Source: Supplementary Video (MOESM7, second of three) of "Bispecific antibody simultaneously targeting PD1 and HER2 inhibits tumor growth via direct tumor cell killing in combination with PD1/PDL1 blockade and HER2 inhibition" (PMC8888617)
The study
The authors build a bispecific antibody (BsAb) from trastuzumab (anti-HER2 IgG) with two anti-PD1 scFvs (from antibody 609A) fused to its heavy chains, and test it on cultured cells and in mice against the two parental antibodies.

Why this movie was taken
It belongs to the microscopy of T cells mixed with HER2-overexpressing tumour cells. By the methods for the still images, green is Alexa Fluor 488 on an antibody bound to PD1 on activated, PD1-overexpressing Jurkat T cells; red/orange is Alexa Fluor 546 on an anti-HER2 antibody (19H6-Hu) on N87 human gastric cancer cells. In the BsAb condition the green antibody is the BsAb; in the comparison it is 609A, with trastuzumab on the tumour cells. The file's caption does not name the condition; BsAb is most likely but unconfirmed. Single panel, two-colour overlay. Frame interval, total time and scale are not given; stills used a 40× objective.

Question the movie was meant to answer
How do the T cells and tumour cells behave towards each other, and how is each label distributed on the cells over time?

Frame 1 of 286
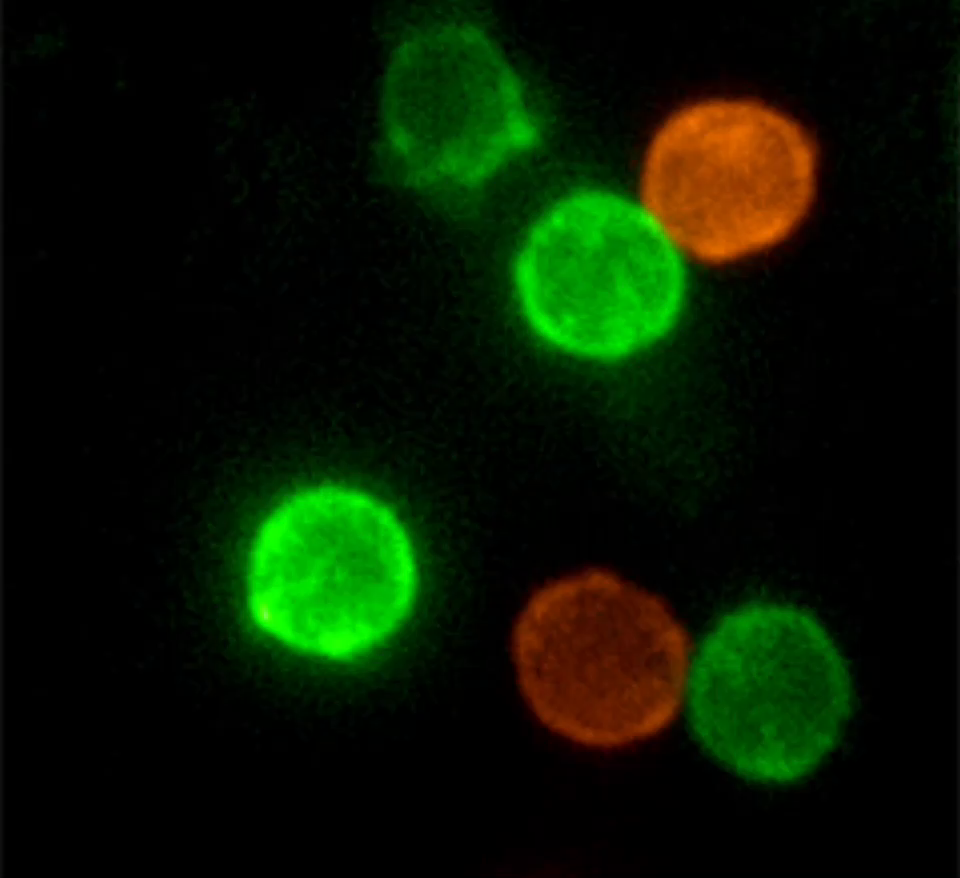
Two cell types that do not normally adhere strongly are being mixed to see whether an antibody can hold them together. The Jurkat T cells overexpress PD1, an inhibitory receptor that, when bound by PD-L1, recruits phosphatases such as SHP2 and damps T-cell receptor signalling. The N87 gastric cancer cells carry abundant HER2, a growth-promoting receptor kinase. The bispecific can grip HER2 with its trastuzumab arms and PD1 with its scFvs, so it could block PD1 while tethering T cell to tumour cell; parental antibodies mixed together could not form that bridge. Which condition this is remains unconfirmed.

Four PD1-labelled T cells and two HER2-labelled tumour cells are in view, and both labels are strongest at the cell rim, as expected for surface receptors. Each tumour cell already touches one T cell, but the junctions are short, the cells stay round, and neither label is clearly concentrated there. These look like early or weak contacts, and chance settling could produce them as well as bridging. One T cell is free and round, while another is angular with a PD1-bright corner, probably a ruffle or protrusion. Brightness differs among T cells, reflecting either bound antibody or focal depth. Persistence, widening contact or receptor gathering would favour true bridging.

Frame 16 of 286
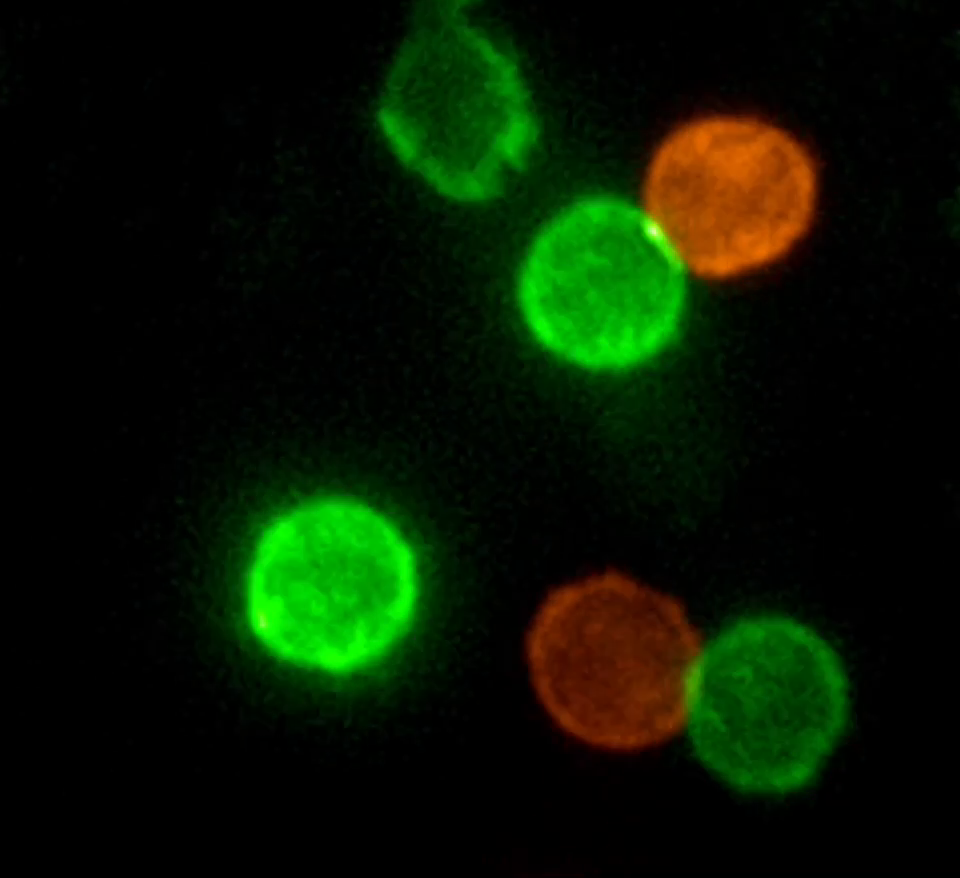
The PD1-bound antibody is now gathering where T cells meet tumour cells. In the single new image of this interval, the upper T cell gains a thin band of label along its junction, about a fifth of a cell diameter long, with an intense spot at one end that outshines the rest of its rim. That spot is too near display saturation to show whether HER2 overlaps it. The lower pair has pressed closer together, and a fainter strip, in which both labels overlap, lines its junction.

If this is the bispecific, the likely process is diffusion trapping: antibody-bound PD1 drifts in the T-cell membrane until its free trastuzumab arms catch HER2 opposite, and each new bridge helps hold the membranes together. Stacked membranes or a small fold could also brighten a contact, particularly in the lower pair. The upper spot is harder to explain by overlap alone, though a focus shift could contribute.

The angular T cell has reshaped its ruffled edge without touching a tumour cell, while the free T cell stays round and shows no comparable new accumulation.

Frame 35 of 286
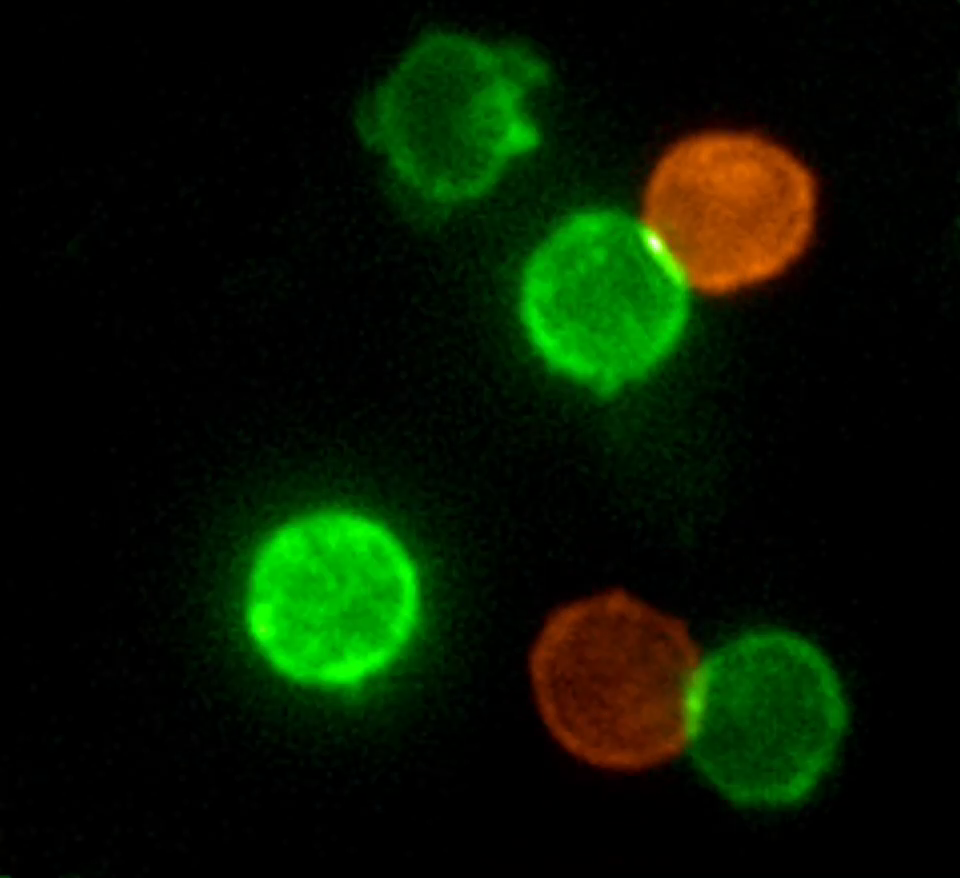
The PD1-bound antibody keeps accumulating at both tumour contacts, which strengthens the case for trapping. In the one new image of this interval, the upper T cell has a brighter, more continuous band along its flattened junction, extending from the earlier spot to cover about a third of a cell diameter. The lower junction has also brightened into a patch stronger than the rest of that T cell's rim, so overlap alone now explains it less well. The upper T cell's surface away from the contact has dimmed by about a tenth, as expected if mobile PD1 drains toward the junction, although focus or bleaching could contribute. HER2 signal overlaps the lower strip but is no stronger there than elsewhere on that tumour cell, so only PD1 is clearly being gathered.

The upper T cell has pushed out a small bump roughly opposite its junction, probably a bleb or ruffle. The free T cell has a fainter one, and the unattached angular cell has rounded its body and extended new lobes, so this surface activity need not be triggered by tumour contact.

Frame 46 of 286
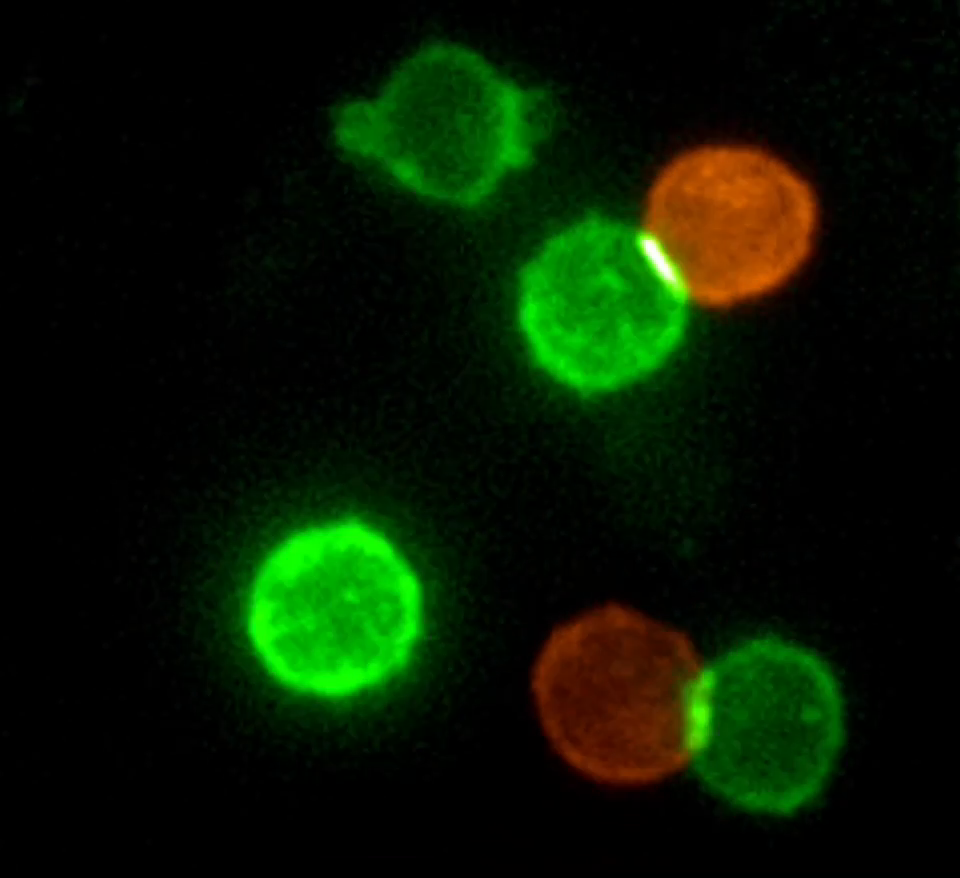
The upper contact is filling with PD1-bound antibody more than it is spreading. The earlier spot has become an almost uniform, very bright band along nearly the whole flattened junction, and the labelled zone is about a fifth longer while the two cells have come hardly any closer. This fits continued capture within an existing footprint, with bridges probably forming along its length. The band now saturates the display, which makes both labels look high there, so any gathering of HER2 cannot be judged. In the largely unsaturated lower strip, HER2 is weaker than on the tumour cell's free rim, which gives no support to HER2 gathering. The upper T cell's remaining rim is still well labelled and shows no clear further dimming, so drainage from it remains unproven.

The lower junction has also brightened into a thicker, patchy strip. It stays fainter than the upper one, perhaps because this T cell carries less label or its contact is tilted.

The free T cell still has no comparable cap. The upper T cell's bump has flattened, while the unattached angular cell has enlarged a lobe on its far side as its opposite lobes shrink, so it remodels without tumour contact.

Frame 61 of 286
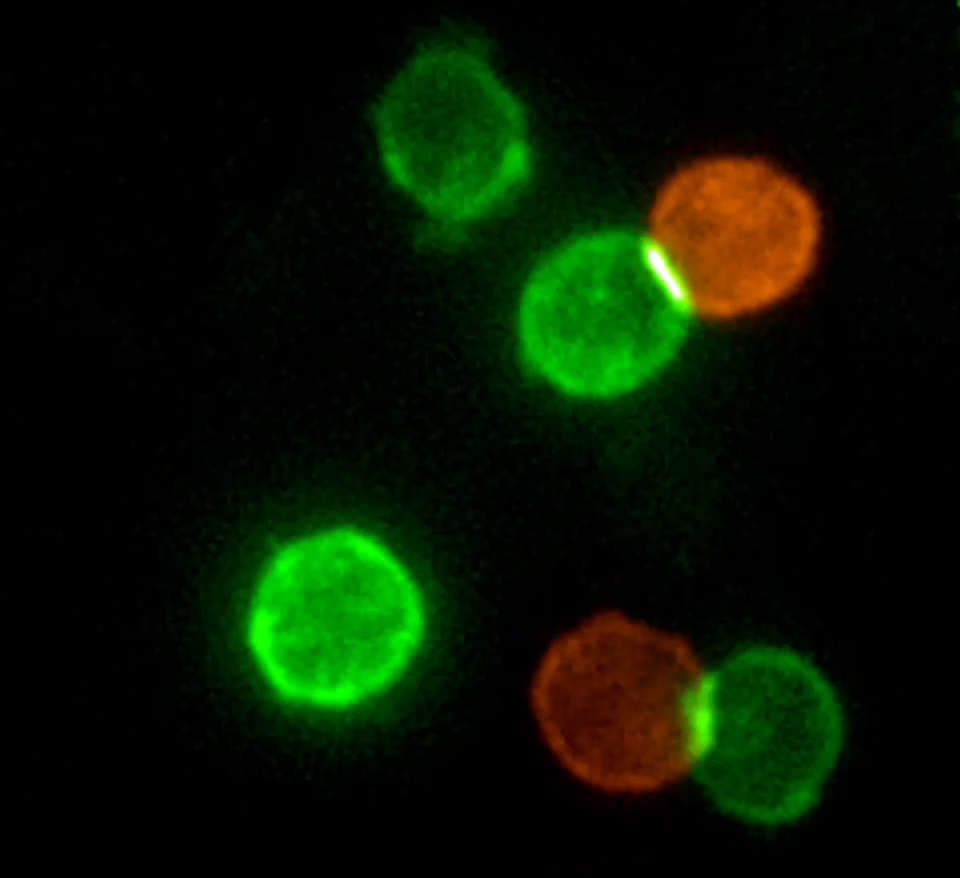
Both T cell–tumour cell junctions are holding, and the PD1-bound antibody within them is becoming more evenly distributed. In the one new image of this interval, the upper band is intense along almost the whole flattened interface, with little gain in length. The lower patchy strip has merged into a more continuous, slightly curved band. If this is the bispecific, bridges have probably filled gaps between earlier clusters, and many weak links now act together to resist detachment.

The upper T cell's body and rim look dimmer while its junction stays bright, again as expected if mobile PD1 is being captured. But the free T cell has dimmed slightly too, so bleaching or focus may explain part of this. HER2 still covers the rest of both tumour cells, without obvious depletion.

The unattached angular T cell has withdrawn its far-side lobe and become more oval, with faint ruffles at its two ends and a PD1-bright patch on one flank. That patch lies on a free edge, so local membrane folding is likelier than bridging there.

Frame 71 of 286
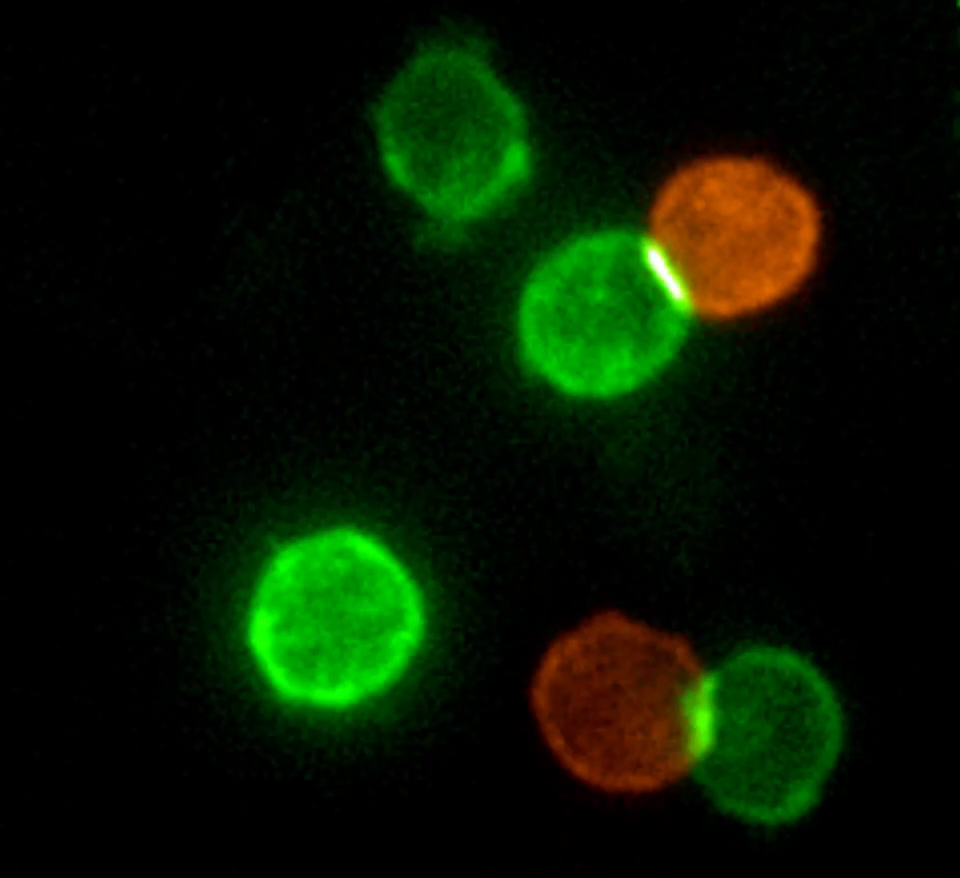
Neither the T cells nor the tumour cells visibly changed over this interval. Both junctions keep the same length and the same distribution of PD1-bound antibody and HER2 signal, and the free T cell still has no cap.

This should not be read as bridging having reached a plateau. Even the unattached T cell's faint end ruffles and PD1-bright flank patch, which were remodelling between earlier notes, are identical throughout. Living ruffles would rarely hold so still, so the movie is probably repeating a single acquired time point, and this stretch says little about how stable the contacts are or whether PD1 is still being captured.

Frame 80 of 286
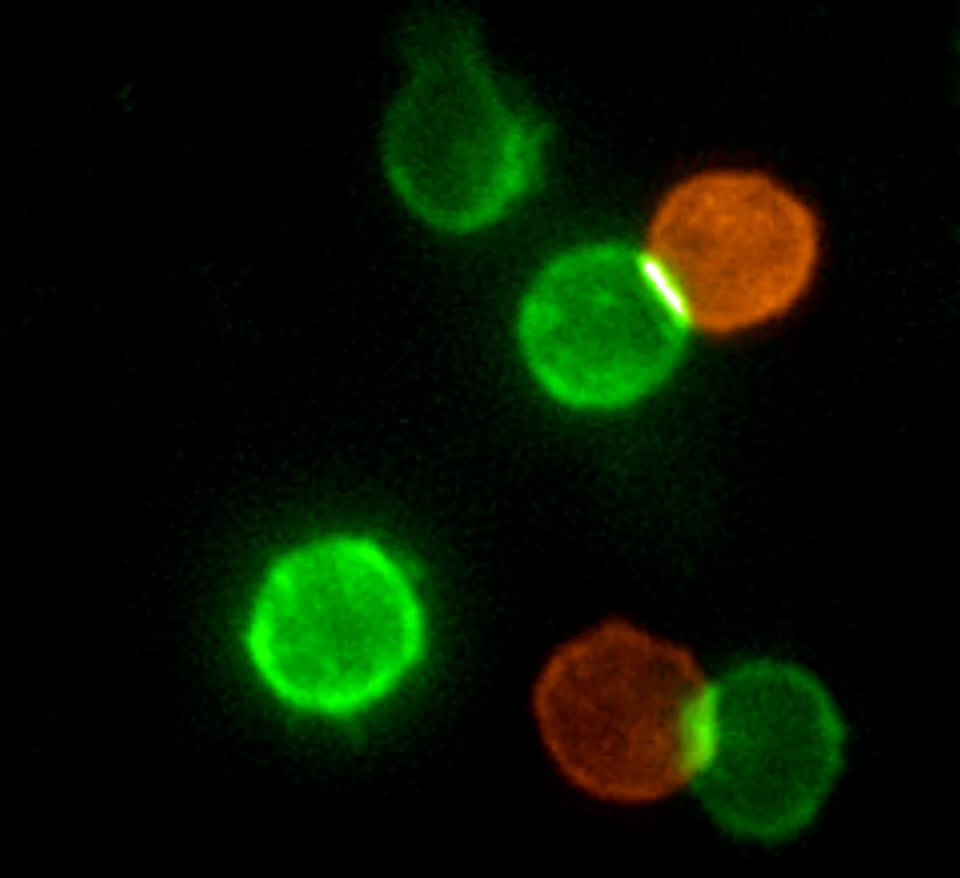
The unattached T cell is remodelling its surface while both tumour-bound T cells stay docked. It has pushed out a broad, blunt lobe on the side away from the neighbouring pair and lost the ruffle at its opposite end, and its PD1-bright flank patch has spread into a ragged fringe. That fits membrane folding better than bridging there. Jurkat cells are known to ruffle and bleb through cortical actin and myosin, which is probably the cause here too.

The upper T cell keeps its intense band of PD1-bound antibody, at most slightly longer, so capture still seems confined to the existing footprint. The lower strip has become broader and more diffuse, with a less intense core. Its receptors may be spreading, but that T cell's rim is also softer, so a tilted contact or focus change is at least as likely.

The free T cell shows only faint new surface bumps and no cap, so strong PD1 gathering remains tied to tumour contact.

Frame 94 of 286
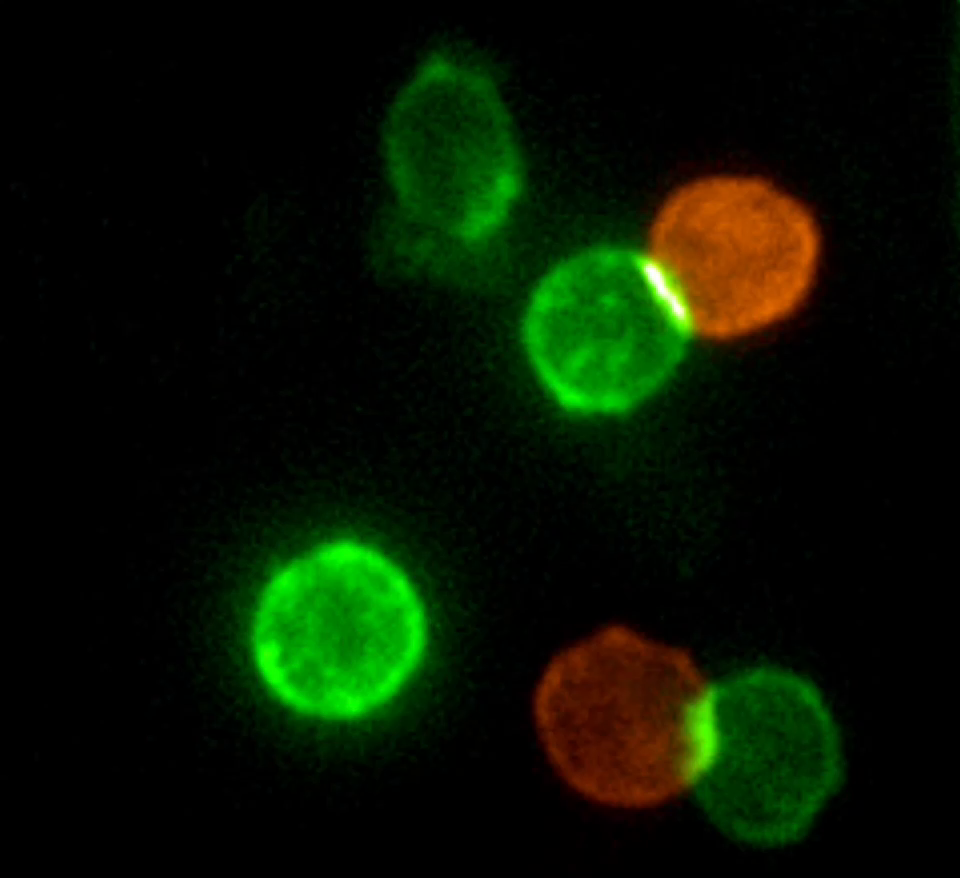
The tumour-bound T cells keep their PD1-rich junctions while their free surfaces go on remodelling, so docking has not immobilised the cell cortex. The upper T cell's intense band holds its length and position, but its opposite side has flattened into a brighter, slightly angular edge, and streaks of PD1-bound antibody now show across its body. These are probably folds in the membrane above or below focus. Internalised receptor–antibody complexes could look similar, and one time point cannot separate them.

The lower junction has sharpened again into a bright, curved strip of similar length, so its earlier diffuseness was more likely tilt or focus than receptors spreading out.

The unattached T cell has withdrawn its far-side lobe, become oval and spread a faint, broad sheet at the opposite end, toward the upper pair. This reversal looks like undirected probing, probably actin-driven. The free T cell has smoothed its outline, with only a small bright spot on its rim and no cap.

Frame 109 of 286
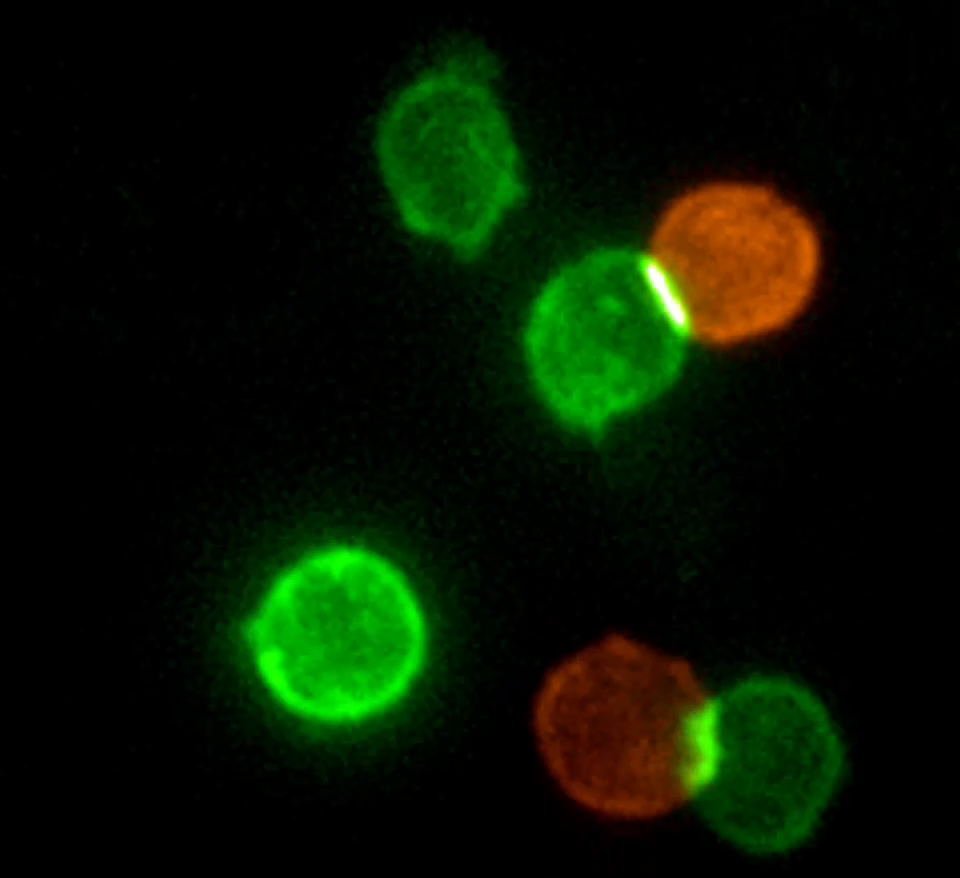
The upper T cell is reshaping its far side while its tumour contact holds. Its flattened edge has drawn out into a short, pointed protrusion roughly opposite the junction, stretching the cell. That might suggest polarisation along the contact axis, but the free T cell has also raised a small point, so ordinary cortical actin activity is enough to explain it.

The PD1-bound antibody band now appears saturated along nearly its whole length with little added extent, consistent with further capture in the same footprint. The rest of that cell's rim stands out less, but its interior is brighter, so a focus shift is as likely as drainage of PD1. One spot inside the cell persists while the other streaks have blurred; it could be a stable fold or an internalised cluster.

The lower junction remains PD1-rich, with a more ragged, bracket-like outline, probably reflecting an uneven membrane fit. The unattached T cell has withdrawn its sheet toward the upper pair and put a faint lobe out on the opposite side, again favouring undirected probing.

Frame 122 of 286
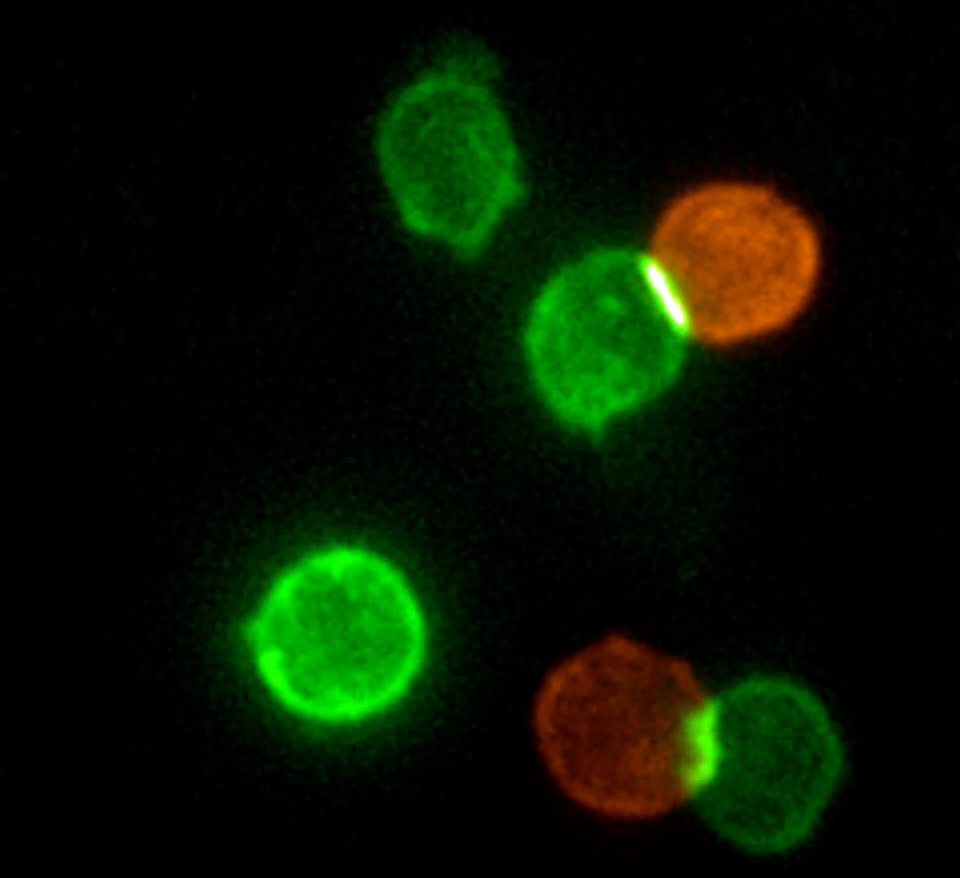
Neither the T cells nor the tumour cells visibly changed over this interval. The upper band of PD1-bound antibody, the bracket-like lower junction, the upper T cell's pointed protrusion and the unattached T cell's faint lobe all keep the same form. Thin protrusions and lobes like these had been reshaping between earlier notes, so this is most likely another held image of one acquired time point rather than a pause in cortical activity.

The interval therefore adds no evidence about how long the contacts last or whether PD1 capture has levelled off. It also cannot settle whether the spot inside the upper T cell is a membrane fold or an internalised cluster, because its unchanged position here does not count as persistence.

